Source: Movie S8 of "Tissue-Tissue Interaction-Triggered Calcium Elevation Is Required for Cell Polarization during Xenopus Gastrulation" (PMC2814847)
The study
The authors culture pieces of Xenopus laevis embryo tissue on fibronectin-coated glass, place them against other tissues or objects, and image calcium and cell alignment in chordamesodermal cells, the cells that form the notochord.

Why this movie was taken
It tests an inert object in place of a neighbouring tissue. The explant is an animal cap made into chordamesoderm by nodal mRNA. A piece of silicone was placed beside it and held on the dish bottom by a cover glass; cells reach it by their own motility, with no outside push. Green is the calcium sensor G-CaMP (brighter when calcium rises); red is membrane-RFP, marking cell outlines. Single panel; the explant fills the lower part. The block is unlabelled and its edge is not marked in the frames; it is presumably towards the top. No clock or scale bar is printed, and the frame interval is not stated for this movie (other time-lapses in the study used 40 s).

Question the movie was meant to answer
Do calcium level, cell shape or cell arrangement change in the explant when its cells meet the silicone, and if so, where and when?

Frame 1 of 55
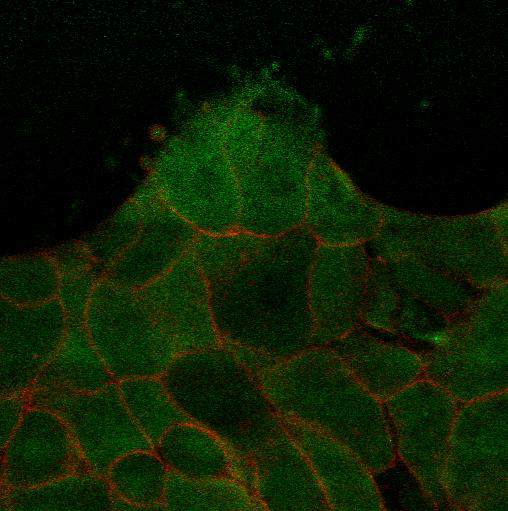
This explant is animal cap tissue that nodal signalling has turned into chordamesoderm, the tissue that forms the notochord. Its cells adhere to one another, crawl on fibronectin with actin-driven protrusions, and in the embryo elongate and intercalate to narrow and lengthen the axis. Calcium can act on actomyosin and adhesion, so a rise at a boundary could link contact to cell polarity. Silicone offers an obstacle without living cells or their signals, so the test is whether physical contact alone changes calcium or cell arrangement.

At the start, two or three cells lead the explant outward as a broad tongue. Their ragged, thin front suggests active lamellipodia, while the smooth, concave margin beside them is probably under tension between anchored points. These leaders have somewhat higher G-CaMP signal than most cells behind. That may be raised calcium, but sensor expression varies between cells, as a few dim followers suggest, and cell thickness also matters, so only change over time can settle it. Membrane-RFP outlines followers that are polygonal, rounded or moderately elongated, with no axis shared across the tissue and some gaps between them. Whether the leaders already touch the silicone cannot be told, so this is a provisional baseline.

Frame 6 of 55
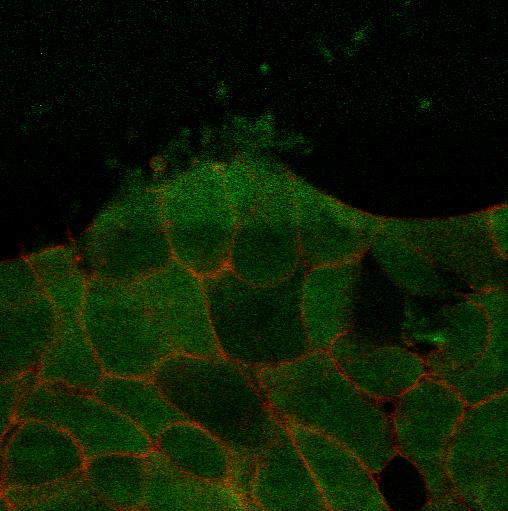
The leading cells lose their forward hold and snap back, so the tongue collapses into a low dome. Most of the recoil falls between frames 2 and 4, and then the cells settle. The leaders shorten and round up, and their rear borders bulge into the dim follower behind, which is squashed front to back. Ragged fragments stay where the front had been, along with a club-shaped stump that disappears by frame 6. This suggests adhesions to the substrate outlasted the retreating cell bodies, which were probably pulled back by actomyosin and tissue tension. Nearby, a dark gap widens among the followers, perhaps as contacts part.

For frame 3 alone, in mid-recoil, G-CaMP about doubles in two small patches at the free edge of the flank cell beside the leaders. Squeezing of this cell may briefly have raised its calcium, but bunched cytoplasm would look similar. The leaders show no rise, and nothing is sustained. Touching the silicone could have triggered the withdrawal, but so could spontaneous retraction. The leaders' brighter front halves end at nearly the same straight level across several cells, so that step is probably optical rather than a calcium gradient. The followers show no shared alignment.

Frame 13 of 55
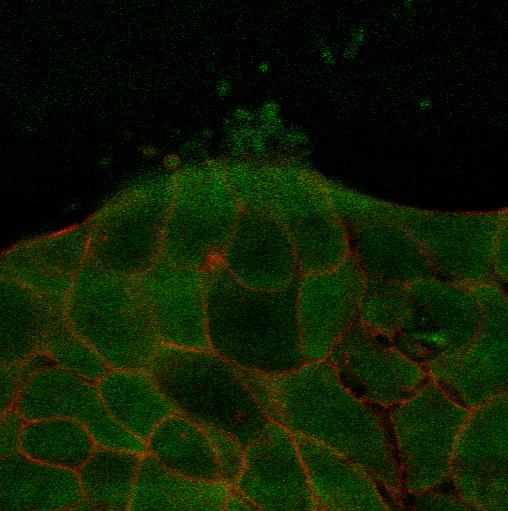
Calcium rises briefly in two separate groups of cells near the margin while the explant closes up again. At frame 10 G-CaMP about doubles in the front of the dome, in the tip and the leader beside it, and in a marginal cell on the far flank together with the follower behind it. The cells between these groups and the dim leader stay level, and membrane-RFP does not brighten in step, so refocusing is an unlikely cause. By frame 11 these cells are nearly back to baseline, while marginal cells on the concave flank next to the dome rise by about a third, then fall by frame 12. That order would fit a weak delayed spread along the margin or a second local trigger. Contact could cause such a pulse, but so could stretch as the cells recover from the recoil, or spontaneous activity.

Meanwhile followers close the large gap, mostly between frames 8 and 11, probably by crawling and renewed cadherin adhesion, although cells entering the focal plane could contribute. A small hole remains, nearly filled by frame 13, so the parting of contacts was temporary. The leaders do not regain their lost ground; their tip stays level while the flanks fill out. The concave flank sags until about frame 8 or 9, then creeps forward. The small bright streak by the gap stays put, and the tissue still has no shared axis.

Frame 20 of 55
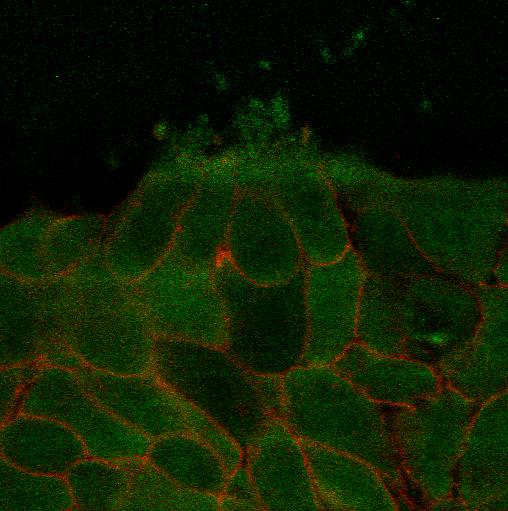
The cells flanking the dome are now advancing, so the explant front is levelling. On the concave side the marginal cells hold still through frame 15, then move forward mainly between frames 15 and 18, and their sharp membrane-RFP edge becomes a diffuse one. They have probably released a taut, contractile margin and spread a thin lamella over the fibronectin. The opposite flank also moves forward, more modestly.

The leaders gain little ground beyond the debris, while their side borders slant toward the tip. A barrier there could stall them, but weak traction after the recoil would look similar, so contact with the silicone remains unproven.

Behind them, cells reseal around the small hole by about frame 19, though narrow clefts persist deeper in the tissue and along one side of the leaders. The dim follower narrows slightly as its neighbours shift. G-CaMP shows no sustained rise in the advancing cells, so this movement proceeds without a detectable calcium response, and no shared axis has emerged.

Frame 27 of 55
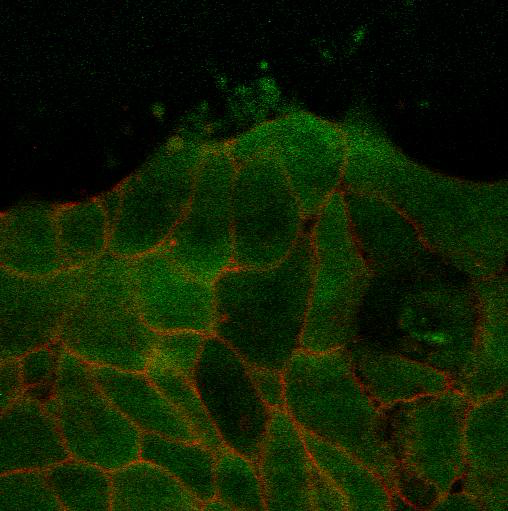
One leader on the side of the dome now regains ground, hauling its whole body forward. Its front pushes out from about frame 22, and its rear border follows most clearly between frames 23 and 25, so it becomes shorter and broader. The follower behind tapers into the vacated space while keeping contact with it, suggesting protrusion coupled to rear contraction and adhesion. This advance weakens the idea that a fixed barrier at the earlier front was stalling the leaders; silicone contact remains unproven.

G-CaMP near the fronts of the advancing leader and its outer neighbour steps up by about a quarter between frames 22 and 24, as they push out, and then stays level. Calcium may be raised locally, but bunching cytoplasm or a change in focal plane could also raise the signal. A marginal cell on the opposite flank brightens by about a quarter at frame 23 alone, perhaps a weak transient.

Elsewhere, a dark gap opens beside the cell carrying the bright streak by frame 27, so resealing there was not lasting, unless a cell left focus. The dim deep follower becomes narrower and turns toward the front-to-back axis, but its neighbours remain variously oriented.

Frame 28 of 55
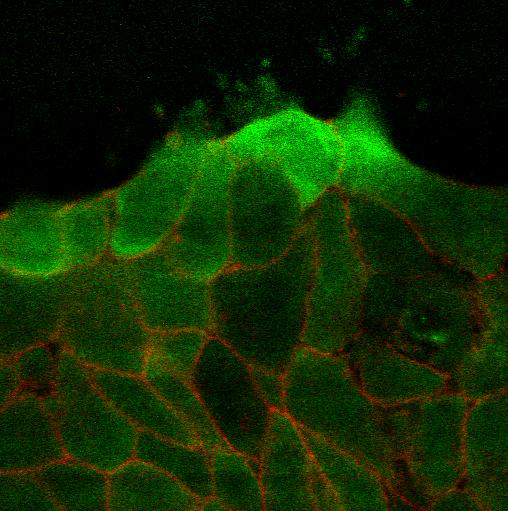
Calcium rises abruptly in the explant's marginal cells for a second time, more strongly and in more of them than at frame 10. Within one frame, G-CaMP rises about two and a half times in the advancing leader and its outer neighbour, and two- to nearly threefold in marginal cells on the opposite flank, while most followers stay level. The dim leader tucked behind the tip responds weakly, and the far end of the outer flank barely, so the rise favours the front row but is not uniform. Outlines hardly move and membrane-RFP does not brighten in parallel, so bunching or refocusing is an unlikely cause. The raised signal at the two leading fronts had been level since frame 24, so the pulse is a sudden event rather than the top of a slow climb.

Responding cells are separated by weaker ones, and one frame cannot show whether calcium spread between them or rose independently. Mechanical contact or traction opening stretch-sensitive channels, perhaps with store release as in human stem cells pulled by force (PMC4337650), is plausible, but the silicone edge is unseen and spontaneous transients remain possible. The cells have not yet changed shape or aligned, so any effect on arrangement must come later.

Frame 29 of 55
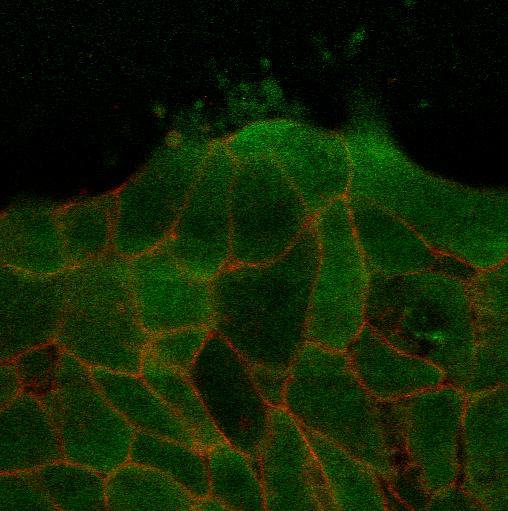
The marginal cells clear most of their calcium within one frame, so this rise, like the one at frame 10, was a brief transient. G-CaMP falls together in the advancing leader, its outer neighbour and the responding cells of the opposite flank. The leader and outer neighbour stay modestly above their level before the peak. Pumps in the plasma membrane and endoplasmic reticulum probably remove the calcium.

As the front dims, cells that had hardly responded now brighten by a quarter to nearly a half: the far part of the outer flank, the cells just behind it, the elongated follower and the streak-bearing cell. The deeper followers and the opposite side stay level. Where membrane-RFP is unchanged, as in the outer flank and the streak-bearing cell, a calcium rise is the likely cause. The same flank also lagged by one frame after the earlier pulse, so calcium or a diffusible trigger such as IP3 or ATP may be passing a short way along and inward from the front, probably weakening as it goes.

The leader's tip draws back slightly and its rear broadens, perhaps a weak calcium-driven contraction. Around the streak-bearing cell, followers close the dark clefts, and outlines sharpen there, so a focal shift may contribute locally. No shared axis has appeared. Two synchronous pulses at the margin fit a contact response or repeated spontaneous activity.

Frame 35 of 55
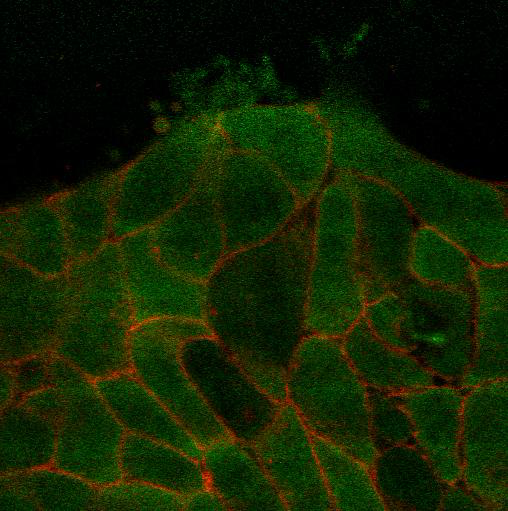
The front-row cells and their delayed neighbours finish clearing calcium by about frame 30, and G-CaMP does not surge again in this stretch. The leader's tip draws back a little further to frame 30, and then the margin creeps forward, mostly from frame 32 on. The leader and its neighbours recover and slightly pass their earlier position, so the second pulse did not start a lasting retraction. The leader's front is now nearly flat, as pressing on an obstacle could make it, but tension along its free edge could do the same.

Behind the leader, a cleft opens where four cells meet, probably because the front pulls ahead faster than contacts can remodel. A small cell appears beside the outer neighbour at about frame 32 and enlarges to frame 35; it is probably wedging in from another depth, as in radial intercalation, though a focal shift could also reveal it. The dim deep follower narrows into a rod, and several cells beside it lie along the same oblique axis. This alignment is local, and cell borders in that region already leaned this way in the first frame, before either pulse, so it cannot be credited to calcium.

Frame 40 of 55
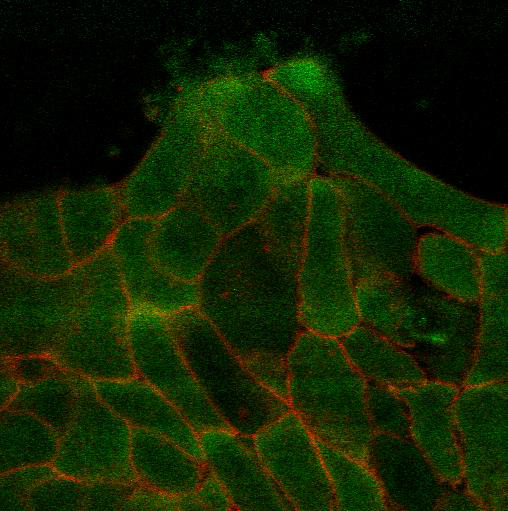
The front-row cells are now drawing the explant back out into a tongue. The leader moves its whole body forward into the zone of fragments and elongates obliquely, while its outer neighbour advances steadily, somewhat faster than before frame 35, and extends past it by frame 40. The free edges on both flanks become more concave, as tension between an advancing tip and slower marginal cells would make them. This progress further weakens the idea of a fixed barrier at the earlier front.

G-CaMP brightens in the leader's front corner at frames 38 and 39, then fades there, while the outer neighbour's tip brightens through frame 40. Unlike the two whole-cell pulses, this signal stays at the protruding ends. It could be local calcium entry during stretch or contact, but cytoplasm thickening at the tip would look similar.

The cleft behind the leader widens at frame 36, then shrinks to a small hole as cells probably restore adhesion. New gaps border the small wedging cell, so its insertion is loosening contacts. The dim rod-shaped follower lengthens forward, but alignment remains oblique and local.

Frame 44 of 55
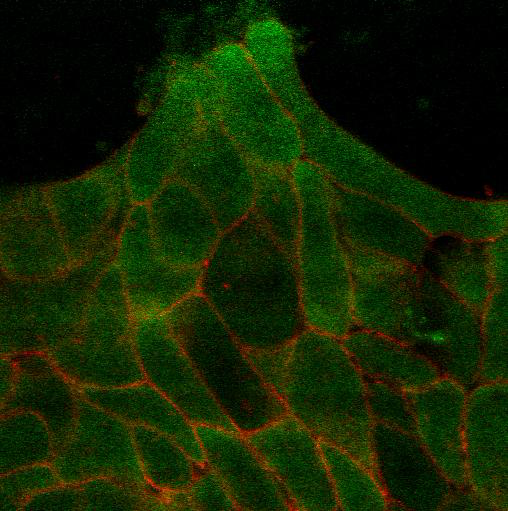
The leading cells keep pulling the explant forward, turning the tongue into a narrower peak. The outer neighbour spreads a broad, flat-fronted tip through frame 42. By frame 43 that tip is a rounded finger, swung toward the leader, probably because its outer corner lost adhesion while traction continued. A dark cleft between the two cells opens at frame 42 and reseals by frame 43, and the leader then stretches into a long oblique cell beside its partner. Their progress past the old front gives no sign of a solid obstacle there.

G-CaMP stays bright in the outer neighbour's tip and strengthens at the leader's front at frames 43 and 44. This frontal signal now outlasts either earlier pulse, but crowded or thicker cytoplasm remains an alternative to raised calcium.

Farther back, the small wedging cell shrinks and blurs beside a dark gap, so its insertion has probably stalled or reversed, unless focus shifted. Elongation toward the tip is clearest in the leaders; followers remain oblique and mixed.

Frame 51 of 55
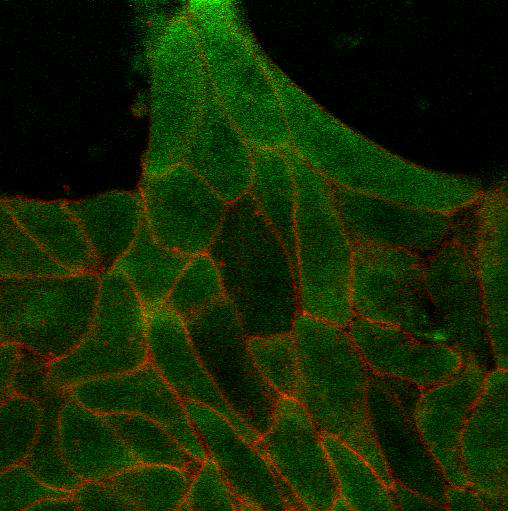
The leaders stretch the explant into a narrow stalk as one flank lets go. Through frame 47 that flank slopes smoothly onto the leaders; by frame 49 its marginal cells have pulled back to a sharp, straight edge that meets the stalk at nearly a right angle. They probably lost a thin lamella and their junction with the side leader, whose rear corner now borders open space. A follower's thin process lingers in that corner, then is gone by frame 51, bringing two new neighbours together. Some sharpening of outlines may be refocusing.

The main leader overtakes the outer neighbour, whose finger thins to a spike by frame 47. G-CaMP strengthens at the leading tip, and from frame 47 it climbs by about a tenth in the bodies of the main leader and outer neighbour, while the side leader and the followers do not brighten clearly. This is consistent with calcium staying raised where the pull is strongest, but crowding at the tip could contribute. The tip has left the field, so silicone contact cannot be judged.

The large dim follower lengthens toward the tip and narrows. Cells here are elongating along the pull, so traction explains this without requiring a calcium cue.

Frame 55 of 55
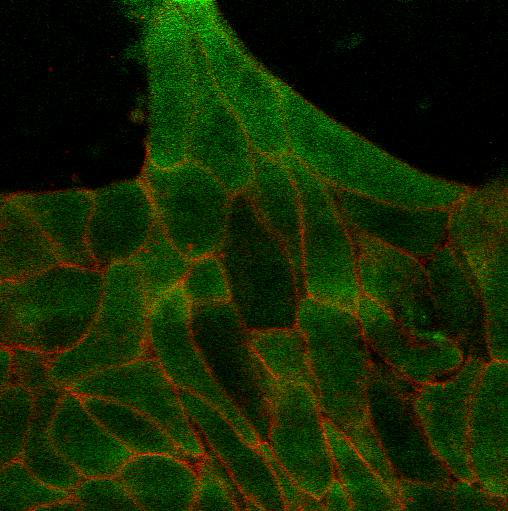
The front-row cells hold the explant stretched, but the pull no longer drives a large rearrangement. The stalk keeps its length within the field, and the far flank's free edge straightens slightly, as continued tension would make it. On the flank that had let go, the marginal cell beside the stalk rounds up and edges forward, so its retraction has stopped and it has probably regained some adhesion.

Deeper in, cells close the cleft beside the small dim cell, while the neighbouring cell near the bright streak bends into a crescent, probably accommodating local crowding. The large dim follower stays elongated but does not lengthen further.

G-CaMP stays highest at the tip and rises slightly in the main leader and outer neighbour but not the side leader, without a wave into the followers. Over the movie, two brief pulses centred on the margin and a later sustained signal favour the front, where elongation follows traction. Followers below the stalk lean obliquely toward it, those behind the retracted flank lie more nearly along the margin, and no single axis is shared. With the silicone edge unseen, none of these signals can be securely credited to contact.

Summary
The explant behaves as a crawling, adhesive sheet: front-row cells pull on the fibronectin, and followers stay attached, deform and rearrange. Leaders recoil at frames 2–4, probably when their adhesions fail, leaving fragments on the substrate. Followers then reseal most gaps (frames 8–19), and the flanks advance (frames 15–20). One leader regains ground from frame 22. Calcium pulses twice. At frame 10 G-CaMP about doubles in two separate groups, the front of the dome and a marginal cell on the far flank with the follower behind it. At frame 28 it rises two- to nearly threefold in more of the marginal cells on both sides. Both pulses are mostly gone one frame later, when the outer flank beside the dome brightens weakly; after the second, some cells just behind that flank do too. The margin creeps forward from frame 32, the front cells draw out a tongue by frame 40, and a narrow stalk forms by frame 51 as one flank pulls back. G-CaMP brightens at the protruding tips from frame 38 and in the main leader and outer neighbour by the end, consistent with sustained calcium elevation, though crowding or thickness could contribute. Leaders and nearby followers elongate toward the tip, probably under traction; deeper cells remain oblique and mixed.

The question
This movie answers it partly. Calcium does change, mainly at the margin: brief pulses at frames 10 and 28, each with a weaker rise in neighbouring cells one frame later, then brighter tips at frames 38–44 and a brighter stalk at frames 51–55. Shape and arrangement also change, as the tongue narrows to a stalk and cells near it elongate (frames 40–55). Followers behind the tip shared an oblique axis from the first frame, and it turns only about 15 degrees toward the tip; the tissue gains no common axis. Neither pulse brought immediate realignment. What the movie cannot show is whether contact caused any of this. The silicone edge is never visible, the tip leaves the field by frame 51, and there is no contact-free control. In companion movies of this study, one-frame pulses in many cells also occur when chordamesoderm meets chordamesoderm, and deep in an explant away from a silicone furrow, so pulses alone do not prove contact with silicone. The movie therefore neither establishes nor excludes a contact response.

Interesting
1. Marginal cells pulse together at frames 10 and 28, though weaker responders lie between them, and both times the same flank brightens weakly one frame later. They may share a mechanical trigger with some spread through gap junctions or secreted ATP. I am confident in the pulses, moderately in the delay, not in the cause. Faster ratiometric imaging with a calcium-insensitive cytosolic reference, plus gap-junction, purinergic or stretch-channel blockers, would test this.

2. G-CaMP later brightens most at the tip of the stalk and in two of the cells stretched into it. Tension could sustain calcium entry, but thickness could mimic it; my confidence is low to moderate. Laser-cutting the stalk or pulling cells with a micropipette, again with a reference dye, would separate these. Chelating calcium would show whether elongation needs it.

3. A small cell appears behind the margin around frame 32, enlarges, partly recedes at frame 44, and is accompanied by opening gaps. It may be attempting radial intercalation in a sheet loosened by traction. My confidence is low, because focus could shift. Z-stacks with mosaic labelling, with and without reduced cadherin adhesion, would test it.

